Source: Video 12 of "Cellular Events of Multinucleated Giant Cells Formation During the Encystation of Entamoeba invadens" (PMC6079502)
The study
The authors starve the reptilian parasite Entamoeba invadens (strain IP-1) in a diluted, glucose-free medium (LG) at 25°C so that it forms cysts in culture. They use microscopy to study the rare multinucleated giant cells (MGC) that appear in these cultures, following the cells and their nuclei at different times of encystation.

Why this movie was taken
It belongs to a set showing nuclei in giant cells of different culture ages; this one is from a 72-hour encystation culture. Single greyscale fluorescence panel. The nuclear dye is not named for this movie; the methods use Hoechst 33342 for nuclei in live cells, so the bright spots are probably Hoechst-stained nuclei. No other marker is stated. The printed clock runs from 00:00 to 04:59 min (read as minutes:seconds), 281 frames, about 1 s apart. Scale bar 50 µm. Identification rests on the file number and supplement list.

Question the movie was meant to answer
How are the nuclei arranged inside a giant cell of this culture age, and does their arrangement change during filming?

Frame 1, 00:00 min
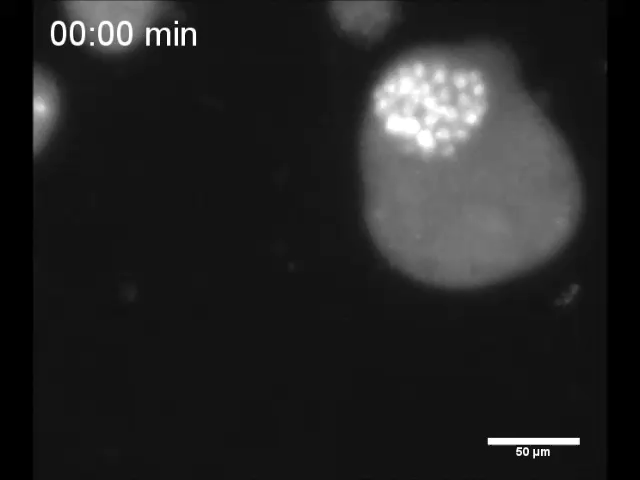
Entamoeba invadens normally answers starvation by rounding up, building a chitin wall and dividing its nucleus to make a four-nucleated cyst. In these LG cultures a few amoebae instead become giant cells holding many nuclei in one cytoplasm. Such cells could arise by fusion of amoebae, by nuclear division without cytokinesis, or both, and a single frame cannot separate these. An amoeba's cytoplasm usually flows, driven by actin and myosin, so nuclei carried freely should scatter and mix. The five minutes of filming test whether they do so here or stay together.

At 72 hours this giant cell spans roughly 120 by 135 µm, far larger than an ordinary trophozoite. It has gathered its nuclei, several tens of bright, probably Hoechst-stained bodies, into one rounded cluster about 60 µm across against one side. The rest of the cytoplasm glows faintly and evenly but appears free of nuclei. That suggests something confines the nuclei, perhaps a cytoskeletal mesh or a membrane-bound compartment; a mass of engulfed cells is also possible. A few larger, brighter bodies at the cluster's inner edge may be overlapping nuclei or nuclei with extra DNA. The smooth outline, with a slight shoulder beside the cluster, does not yet show whether the cell is moving.

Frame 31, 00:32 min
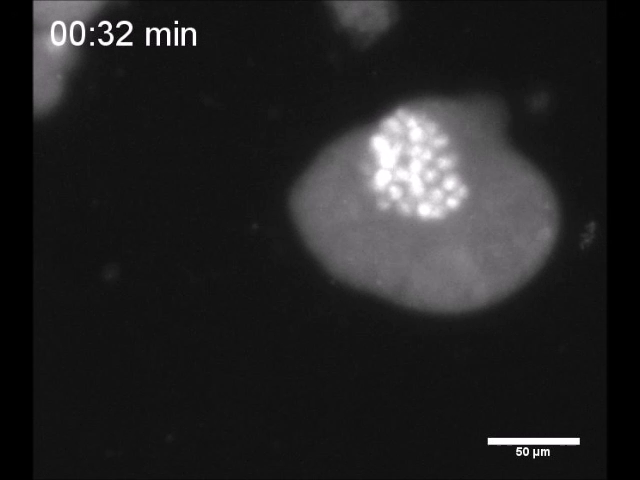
The giant cell is an actively crawling amoeba, so no rigid cyst wall holds it after 72 hours. During the first 10 s or so it advances on the side opposite the nuclei. It then opens a new front to one side, a broad, blunt bulge that pushes out about 35 µm in about 22 s while the margin behind the nuclei retracts. Probably the actin-myosin cortex contracts at the rear and drives cytoplasm into a weaker stretch of cortex. The persistent shoulder behind the cluster may be a tail-like uroid.

The nuclei ride this movement together. Their cluster shifts about 34 µm and turns roughly 60°, carrying the brightest bodies around its edge, yet neighbours stay neighbours and its outline hardly changes. The surrounding cell does not turn with it: a diffuse bright patch on the far side of the cell keeps its bearing from the nuclei, and a bright granule near the margin drifts slightly the other way. The cluster therefore rotates as one body within the cytoplasm, and no nucleus visibly leaves for the new bulge. This supports a linkage or enclosure rather than free mixing, but does not distinguish a cytoskeletal mesh from a membrane-bound compartment.

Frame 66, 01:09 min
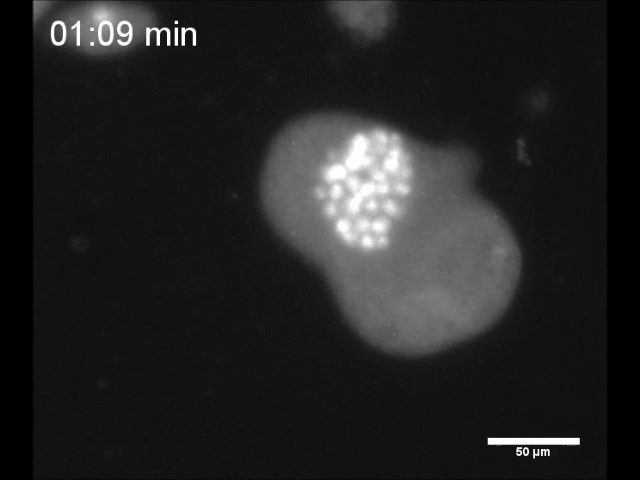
The giant cell now pushes cytoplasm into two competing fronts. From 00:32 to 00:51 it broadens a lobe on the side nearest the nuclei. After that the opposite lobe speeds up, gaining most of its roughly 24 µm advance, while its outer flank retracts. A waist forms as the margin between the lobes sinks inward, facing the notch at the persistent shoulder. Probably the actin-myosin cortex contracts there, or the margin is simply left behind by two diverging lobes. The neck is still about 90 µm wide, so this need not be the start of division.

The nuclei shift another 30 µm or so toward the first lobe and end at its base. Their cluster turns about 45°, mostly before 00:51, yet keeps its internal pattern, including a central chain of nuclei and a dark gap. No nucleus visibly enters the larger, advancing lobe. Turning almost as one body strengthens the case that the nuclei are held together, though what holds them remains unseen.

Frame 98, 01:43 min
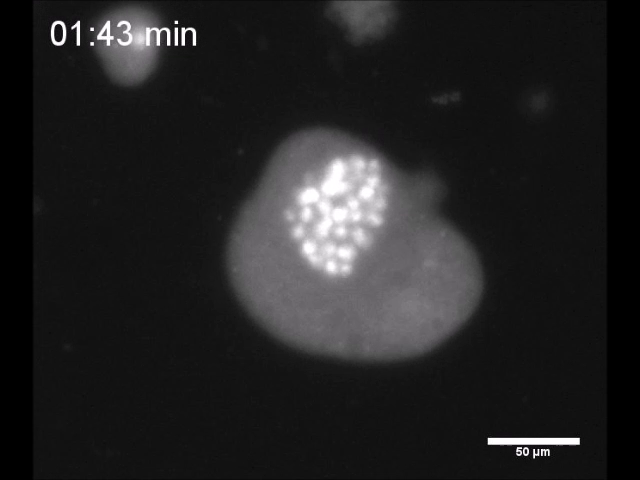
The giant cell undoes its split into two lobes and reunites behind a single front, so the waist was a passing effect of competing pseudopods, not the start of division. From about 01:14 the larger lobe bulges sideways into the waist. The margin there advances about 50 µm by 01:43, nearly 2 µm per second, leaving only a shallow dent. The opposite flank withdraws about 20 µm and the first lobe shrinks back slightly. Probably contraction on these retreating sides drives cytoplasm into the new front. The small shoulder trails on the side away from this advance, which supports its being a uroid.

The nuclei shift about 20 µm in the same general direction, but this time their cluster barely turns. Its chain, gap and brightest bodies keep their relative places, and no nucleus visibly enters the new bulge. The cluster therefore travels with the cell body while the surrounding cytoplasm reshapes around it. This fits a cohesive linkage or enclosure, still unidentified.

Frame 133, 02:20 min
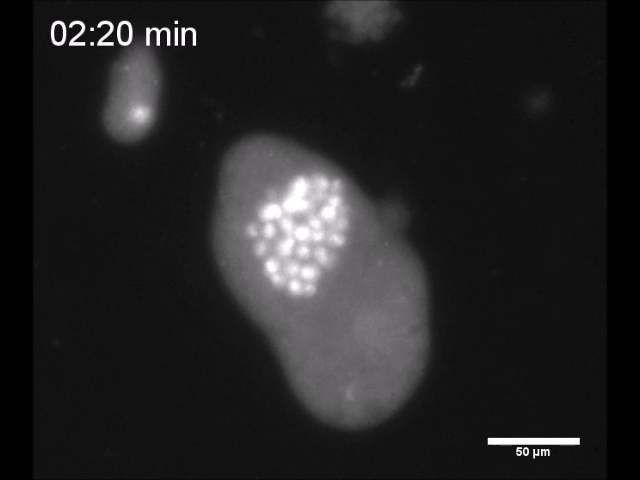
The giant cell switches fronts again and stretches to about 170 µm long. From about 01:50 a blunt lobe opens beside the nuclei, while the opposite end swings round and pushes out roughly 37 µm, fastest between 01:56 and 02:14. The flank that led the last advance withdraws nearly 30 µm, and a dent forms on the other flank, so contraction there is probably squeezing cytoplasm into the front.

The cytoplasm near the nuclei is clearly fluid. The bright granule, which had stayed near the outer margin early on, runs from the side of the withdrawing flank past the cluster and curves into the front, ending over 80 µm away and reaching more than 4 µm per second. Meanwhile the nuclei shift only about 23 µm, closely matching the shoulder, with no visible turn or change of neighbours. This is the best evidence so far that they are held together against streaming, perhaps anchored near the rear. In the smaller neighbouring amoeba, by contrast, a single bright body, probably its nucleus, is carried toward the leading end.

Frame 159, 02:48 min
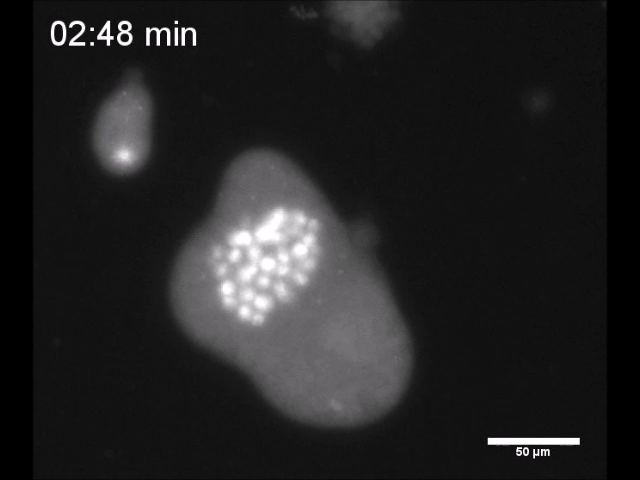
The giant cell changes direction again: it stalls the far front that led before and opens a broad lobe beside the nuclei, where its flank had been dented. The lobe fills the dent and then bulges outward, moving that margin about 40 µm in 28 s. Cytoplasm probably comes from the opposite flank, which withdraws about 20 µm at the level of the nuclei and less than 10 µm toward the far end. The old front barely advances and the bright granule lingers near its tip, so streaming there has probably weakened. The shoulder again trails opposite the newest front, as a uroid should.

The nuclei shift about 25 µm toward the lobe and turn about 15°, keeping their neighbours. None visibly enters the lobe although it opens right next to them, so distance alone cannot explain their exclusion; confinement can. Their spacing from the shoulder changes little, compatible with anchorage but also with both simply following the cell body. The smaller amoeba crawls on with its bright body close behind the leading edge.

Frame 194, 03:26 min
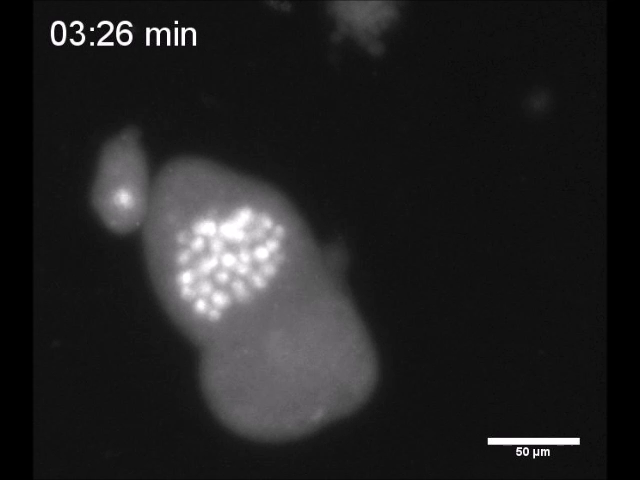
The giant cell keeps filling the lobe beside its nuclei until it meets the smaller amoeba, then switches fronts. By about 03:07 the lobe has pushed some 30 µm into the former dent, and a second later the two cells appear to touch. After 03:13 its far end swells sideways, advancing about 25 µm in some 13 s while the opposite flank withdraws. Contact may have prompted the switch, but the cell has also changed fronts without contact. A shallow waist returns, still over 80 µm wide, so it probably reflects the new bulge rather than division.

The nuclei move about 20 µm, mostly before 03:13, and turn about 10° without changing neighbours, and none visibly enters the far bulge. The shoulder slips roughly 14 µm along the margin relative to them, which argues against rigid anchorage there.

The smaller amoeba stays pressed along the giant cell with its bright body inside its own outline and a darker line between the two cells, so no fusion is visible during this contact.

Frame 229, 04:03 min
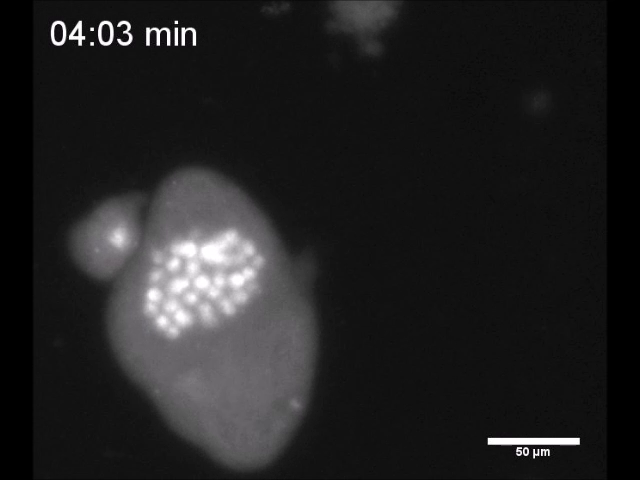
The giant cell erases its waist again by switching fronts, so this constriction too was a product of pseudopods rather than division. The far end first advances about 20 µm, then stalls near 03:44. Cytoplasm then swells into the waist below the smaller amoeba, moving that margin about 35 µm by 04:03, nearly 2 µm per second. The opposite flank withdraws by a similar distance over the whole interval, so contraction there probably feeds the bulge. The diffuse bright patch, of unknown identity, drifts roughly 50 µm toward the new front, suggesting that this cytoplasm streams.

The nuclei move only about 19 µm, mostly after 03:44. Their cluster turns about 10° and becomes slightly longer, by under a tenth, and a little narrower, yet neighbours stay together and none visibly enters the bulge. Such mild deformation fits an elastic or flexible linkage or enclosure better than a rigid one.

The smaller amoeba rounds up and turns outward, probably deflected by the bulge. Its bright body now lies toward the giant cell, so it does not always stay near the leading end, and no fusion is visible.

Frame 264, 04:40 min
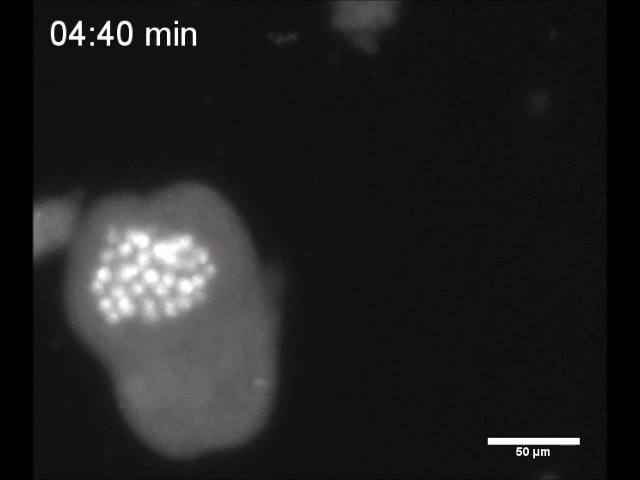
The giant cell first carries its whole body sideways, then pushes out two new fronts. Until about 04:22 the bulge beside the nuclei advances some 20 µm and stalls, while the opposite flank keeps withdrawing about 20 µm in all. The granule and diffuse patch move roughly 20 to 30 µm with the nuclei, so this is mainly movement of the whole body, with less streaming than before. After 04:28 cytoplasm swells into a lobe near the smaller amoeba and broadens the far end, leaving dents beside the lobe and along the flank. Probably the actin-myosin cortex yields at two places while the withdrawing flank contracts.

The nuclei move about 28 µm and turn about 15°, again with neighbours unchanged and none visibly entering either bulge, so their cohesion outlasts another change of fronts.

The smaller amoeba elongates and crawls outward, partly leaving view. Its bright body moves from the giant cell's side to the leading end, so this contact shows no fusion.

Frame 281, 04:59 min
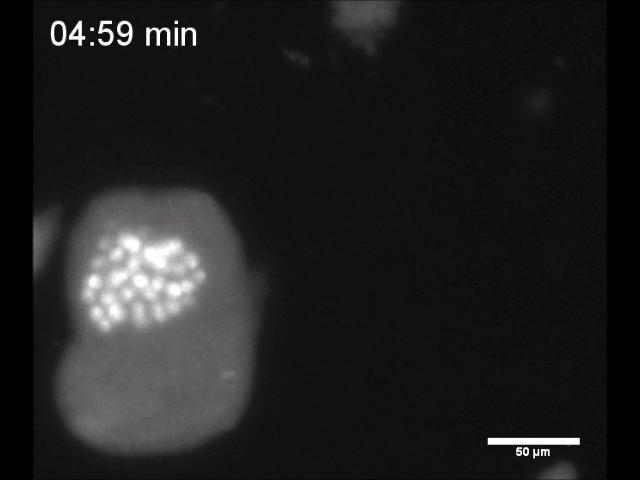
The giant cell switches fronts once more, turning the flank dent below its nuclei into a broad bulge. That margin moves out about 33 µm, mostly by 04:47 and then more slowly, while the opposite flank withdraws about 12 µm. The upper lobe sinks slightly and its dent fills. A new notch beside the bulge is another product of pseudopods, as the cell is still nearly 100 µm wide there. Pressure from cortical contraction probably drives the flow: the granule moves about 18 µm and the diffuse patch roughly 30 µm toward the front.

The nuclei move only about 7 µm and turn a few degrees, keeping their neighbours, and none visibly enters the bulge. The smaller amoeba separates without visible fusion.

Over five minutes, then, the nuclei stay in one cluster that travels, turns and deforms slightly without mixing. This supports cohesion or enclosure, but the movie reveals neither what holds them nor whether fusion or nuclear division produced them.

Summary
Starved *Entamoeba invadens* normally forms small walled cysts with four nuclei. At 72 hours, this giant cell is still a crawling amoeba with several tens of nuclei, and it travels roughly 180 µm in five minutes. Actin-myosin contraction probably drives its cytoplasm into whichever margin yields. The cell opens a side front by 00:32, splits its advance between two lobes by 01:09 and reunites behind one front by 01:43. It stretches to about 170 µm by 02:20, then keeps switching fronts until 04:59. Each waist stays wide and is later erased or reshaped, so no division is seen. A uroid-like shoulder persists through these reversals.

The nuclei travel as one cluster. It turns about 160° in all, some 105° of it in the first 70 s, while cytoplasmic marks on the far side of the cell do not turn with it. Between 01:43 and 02:20, a granule streams past the nuclei while they hold together. A smaller amoeba apparently touches the giant cell from about 03:08, then separates shortly before 04:59 without visible fusion.

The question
The nuclei are packed into one compact, off-centre cluster, with nearly all the remaining cytoplasm free of visible nuclei. During filming the cluster moves with the cell, turns and lengthens slightly, but its internal arrangement stays largely the same. Over two dozen bodies can be followed through most or all of the movie; between 00:00 and 04:59 they typically depart from a rigid turn by under 2 µm, and none visibly enters a new lobe.

The movie answers the question clearly for this one cell in projection. Companion movies suggest that such cohesion is not general: the nuclei of a 48-hour giant cell scatter, regroup and enter lobes, and a small cluster in a 24-hour cell splits into separate groups. This fits tighter aggregation by 72 hours, but one cell per age, of very different sizes, cannot show what is typical. Depth order, slow rearrangement and the means of confinement remain unresolved.

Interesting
1. The nuclei turn inside the cell as one body and resist flow that carries a granule at over 4 µm per second. A cytoskeletal mesh, an enclosing membrane or linked nuclei could hold them. Engulfed cells are less likely but not excluded. I am confident of the cohesion, not its cause. Membrane and actin labels, electron microscopy and careful cytoskeletal drug treatment could separate these.

2. Some nuclear bodies stay larger and brighter throughout. Giant cells early in encystation are reported to hold nuclei of varied size (PMC10543420), so these may be polyploid. However, their signal saturates, and the largest, an elongated body, changes outline and fades at one end by 04:03, which fits overlapping nuclei better. Confidence is low. Confocal stacks with DNA quantification and a nuclear-envelope marker would test this.

3. Contact with the smaller amoeba ends without fusion, as does a contact in the 24-hour companion movie. Fusion is reported as the main origin of these giant cells, but they are said to fuse less after 72 hours (PMC10543420), so the stage may have passed; the partner or contact time may also matter. Two encounters are weak evidence. Mixing differently labelled amoebae at several ages and following them for hours would test this.

